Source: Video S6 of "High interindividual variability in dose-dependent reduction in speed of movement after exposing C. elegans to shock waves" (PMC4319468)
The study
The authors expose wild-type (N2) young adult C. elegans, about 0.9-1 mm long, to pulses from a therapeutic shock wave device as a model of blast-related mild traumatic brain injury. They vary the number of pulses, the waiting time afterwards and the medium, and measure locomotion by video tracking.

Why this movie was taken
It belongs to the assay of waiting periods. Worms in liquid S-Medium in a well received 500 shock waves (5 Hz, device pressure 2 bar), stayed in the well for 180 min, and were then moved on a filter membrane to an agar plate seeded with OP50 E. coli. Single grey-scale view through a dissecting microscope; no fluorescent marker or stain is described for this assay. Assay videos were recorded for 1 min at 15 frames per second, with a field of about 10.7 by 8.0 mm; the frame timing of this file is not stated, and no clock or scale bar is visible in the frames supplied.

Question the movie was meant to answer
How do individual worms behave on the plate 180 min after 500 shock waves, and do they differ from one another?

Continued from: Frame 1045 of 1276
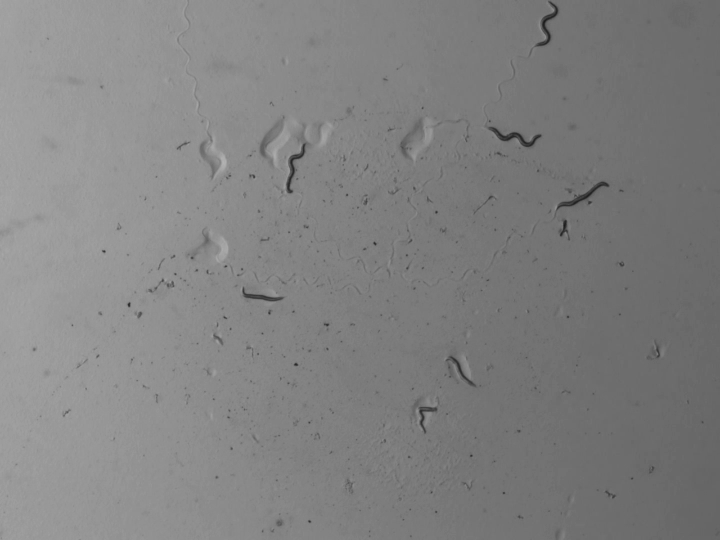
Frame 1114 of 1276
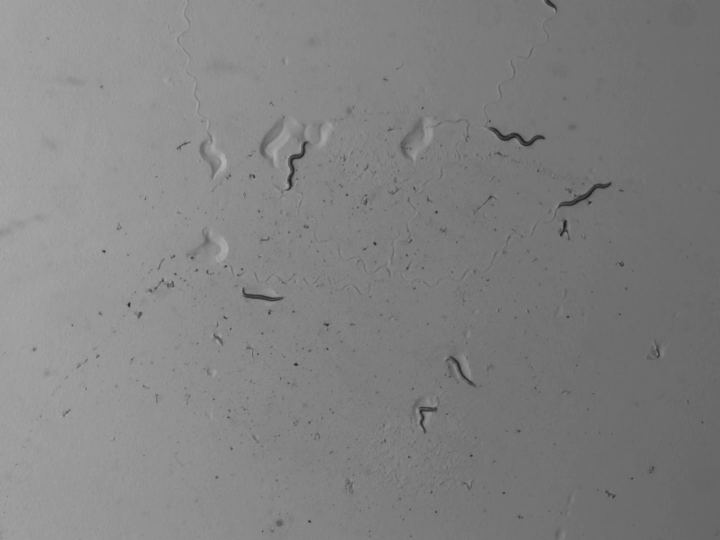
The leading crawler sustains its forward run until it is almost out of view, with only its tail left and a regular wavy groove behind it. It covers a little over half a body length with no stall or reversal, at about its earlier pace. Its tail follows the bends its front half made earlier, so the wave still passes along the body with little slip.

The paused worm keeps backing toward its patch, but only by about a twentieth of a length, less than before in a longer interval. Its presumed head curls into a deep hook, holds it, then opens, while faint grooves lie just beyond that end, consistent with earlier sweeps over that agar. Head bending thus remains much stronger than body drive, and the backing looks like a weak, fading reversal.

The slow worm and stalled crawler each creep forward only a few percent of a length while keeping their crawling bends. The three still worms remain motionless.

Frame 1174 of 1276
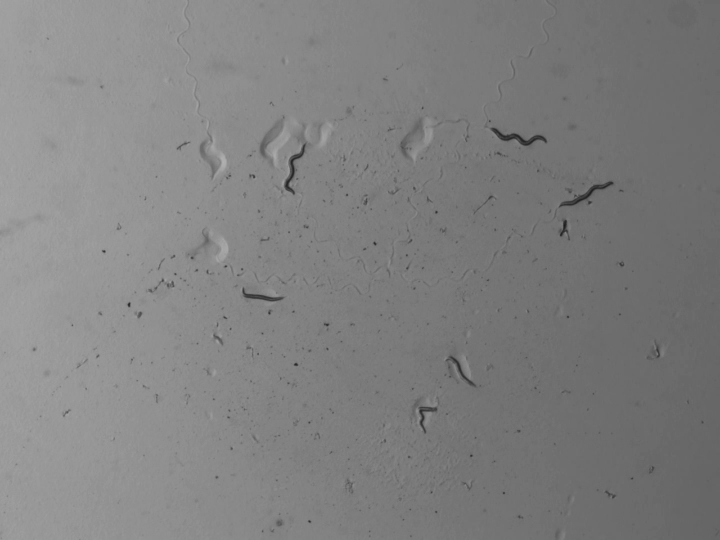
The paused worm ends its weak reversal and returns to slow forward movement. Its presumed head first extends away from the patch, then swings across and hooks to the other side, while its tail draws back from the patch edge by roughly a twentieth of a body length. The whole body shifts along its own curve, so head bending now recruits a little forward propulsion, probably as command passes from AVA back to AVB and the B-type neurons. Having crept both ways, it can use both directions, so what it lacks is sustained drive rather than one particular circuit.

The leading crawler leaves view early on, its forward run unbroken as far as it could be followed. The slow and stalled worms again creep forward only a few percent of a length with their crawling bends intact, which could be dwelling on food or low drive after the pulses; without untreated controls here, the movie cannot separate these. The three still worms remain motionless.

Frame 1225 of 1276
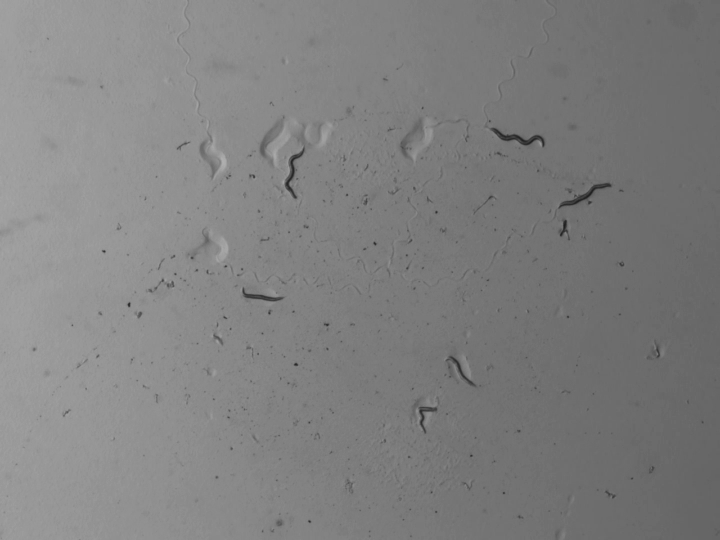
The paused worm keeps its slow forward drive going. It alternately extends and hooks its presumed head, then opens it and reaches away from the patch, while its tail draws back behind it. It gains only about a twentieth of a body length, no more than before, but the switch out of reversal has lasted. The body still follows its own curve, which fits weak B-type drive carrying the bend rearward.

The stalled crawler inches forward, sweeps its head to one side, then slips back by about a twentieth of a length while the head flattens again, a very small reversal that cancels its advance. Such forward and backward shuffling with little net travel is typical of dwelling on food in untreated worms (PMC2762077), so in this worm, which crawled well earlier, a change of behavioural state is as likely as impairment. The slow worm has stopped advancing, yet curls its head, relaxes it and curls it again. Its tail hardly moves, so these bends are not passed into thrust. Head circuits, probably including SMD and RMD, thus seem to work without engaging the body wave.

The three still worms remain motionless, without even such head movement.

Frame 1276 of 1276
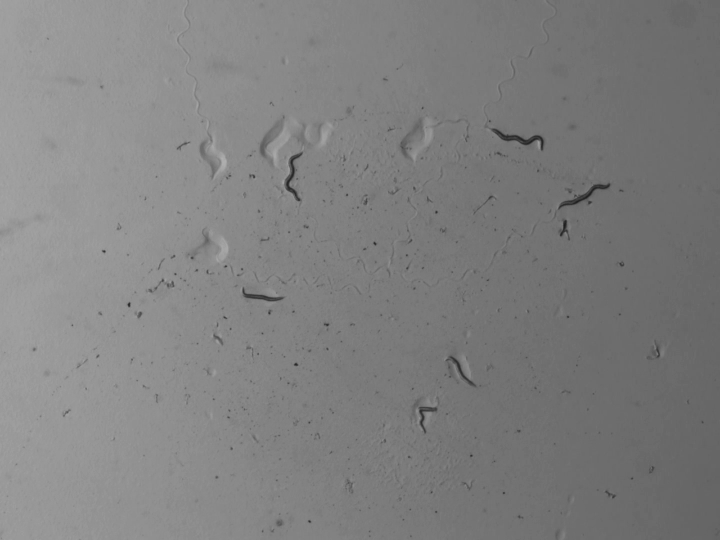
The paused worm keeps its weak forward drive to the end and is the only one travelling. Its presumed head bends into a hook, then opens and extends away from the patch, while its tail draws back by about a tenth of a body length, roughly twice the previous gain. The slow worm deepens and reshapes its head hook while its tail hardly moves, so head bending still fails to engage the body wave. The stalled crawler keeps its place, bending its head one way and then the other. The three still worms remain motionless.

The movie thus ends with individuals sharply divided three hours after the same pulses. Five show coordinated crawling at some point, two of them leaving view, so their forward circuit and muscles work at least intermittently. Three never visibly move, perhaps from paralysis, quiescence or death. Unequal local exposure or differing vulnerability or recovery could explain the split, but without untreated controls on this plate or a touch test the movie cannot establish the cause.

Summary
C. elegans crawls by bending its head from side to side and passing each bend rearward. Motor neurons drive the body muscles, and command interneurons select forward or backward movement. In five of the eight worms this system works at least intermittently. Their bodies slide through nearly fixed bends and leave wavy grooves, so the wave runs with little slip. The middle worm leads at first, then reverses (by frame 112), resumes forward on a new path (by 163), travels on with short stalls and nearly stops from about 780. The worm that starts beside the nearly straight one turns away from it (about 260-290), reverses briefly (about 490), touches the slow worm (about 685-855), passes it and leaves view soon after 1114. The worm farthest from the group leaves view soon after 436. The slow worm crawls about half a body length between 196 and 400, then advances at a small fraction of the crawlers' speed: the kymograph shows its body taking roughly 800 frames to pass one line. The paused worm mostly swings its presumed head, backs weakly (about 997-1114), then creeps forward. Three worms never visibly move.

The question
Three hours after the same 500 pulses, the worms differ strongly from one another. Three hold identical places and postures from frame 1 to 1276. Two are mostly slow or paused despite active heads, and three crawl well for at least part of the movie, two of them leaving view (compare 1, 196, 670, 997 and 1276). The movie answers the descriptive question clearly, but only for eight worms on one plate. It answers the cause only in part. In the study's movie of unexposed worms most crawl, the brisker ones at a similar or higher pace per frame than the leading crawlers here, while a few stay in wet furrows and one curled worm keeps its place. In its movie without a waiting period nearly all worms lie extended and motionless. Mobility here thus looks intermediate, which fits partial recovery, but these are different worms and the frame timing is not stated. Untreated worms on OP50 also dwell about 80% of the time (PMC2762077), so slow crawling need not be injury. Without a before-exposure record or a touch test, the movie cannot show whether the still worms are paralysed, quiescent or dead, or whether handling contributed.

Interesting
1. Two worms bend their heads with little propulsion (frames 508-1276), and the middle worm, once the fastest, ends the same way. Head circuits may be spared while drive to the body is low, or the worms may be dwelling; their small forward and backward shuffles suit dwelling. The behaviour is clear, the cause uncertain. Calcium imaging of AVB and B-type neurons, with untreated and off-food controls, would test this.

2. The still worms keep different fixed shapes and measure about 0.6-0.7 mm, against roughly 0.9-1 mm for the crawlers. One is sharply kinked, with a pale-centred arm joined to a thin one. No wavy crawling track leads to them, so they probably have not crawled since transfer. Contracted muscle, lost internal pressure, body-wall damage, death or simply smaller worms are all possible. Gentle and harsh touch, pharyngeal pumping, a dead-cell dye, body length before and after exposure and overnight recovery would separate these.

3. A crawler slides along the slow worm's tail without reversing, and the slow worm shows no prompt escape (about 685-855). After the neighbour leaves, the slow worm creeps two to three times faster for about 200 frames (to about 1060), then slows again. This could be a delayed response to touch, release of a tail held under its neighbour, or chance; my confidence is low. Calibrated nose and tail touch with PLM imaging in treated and sham worms would test it.

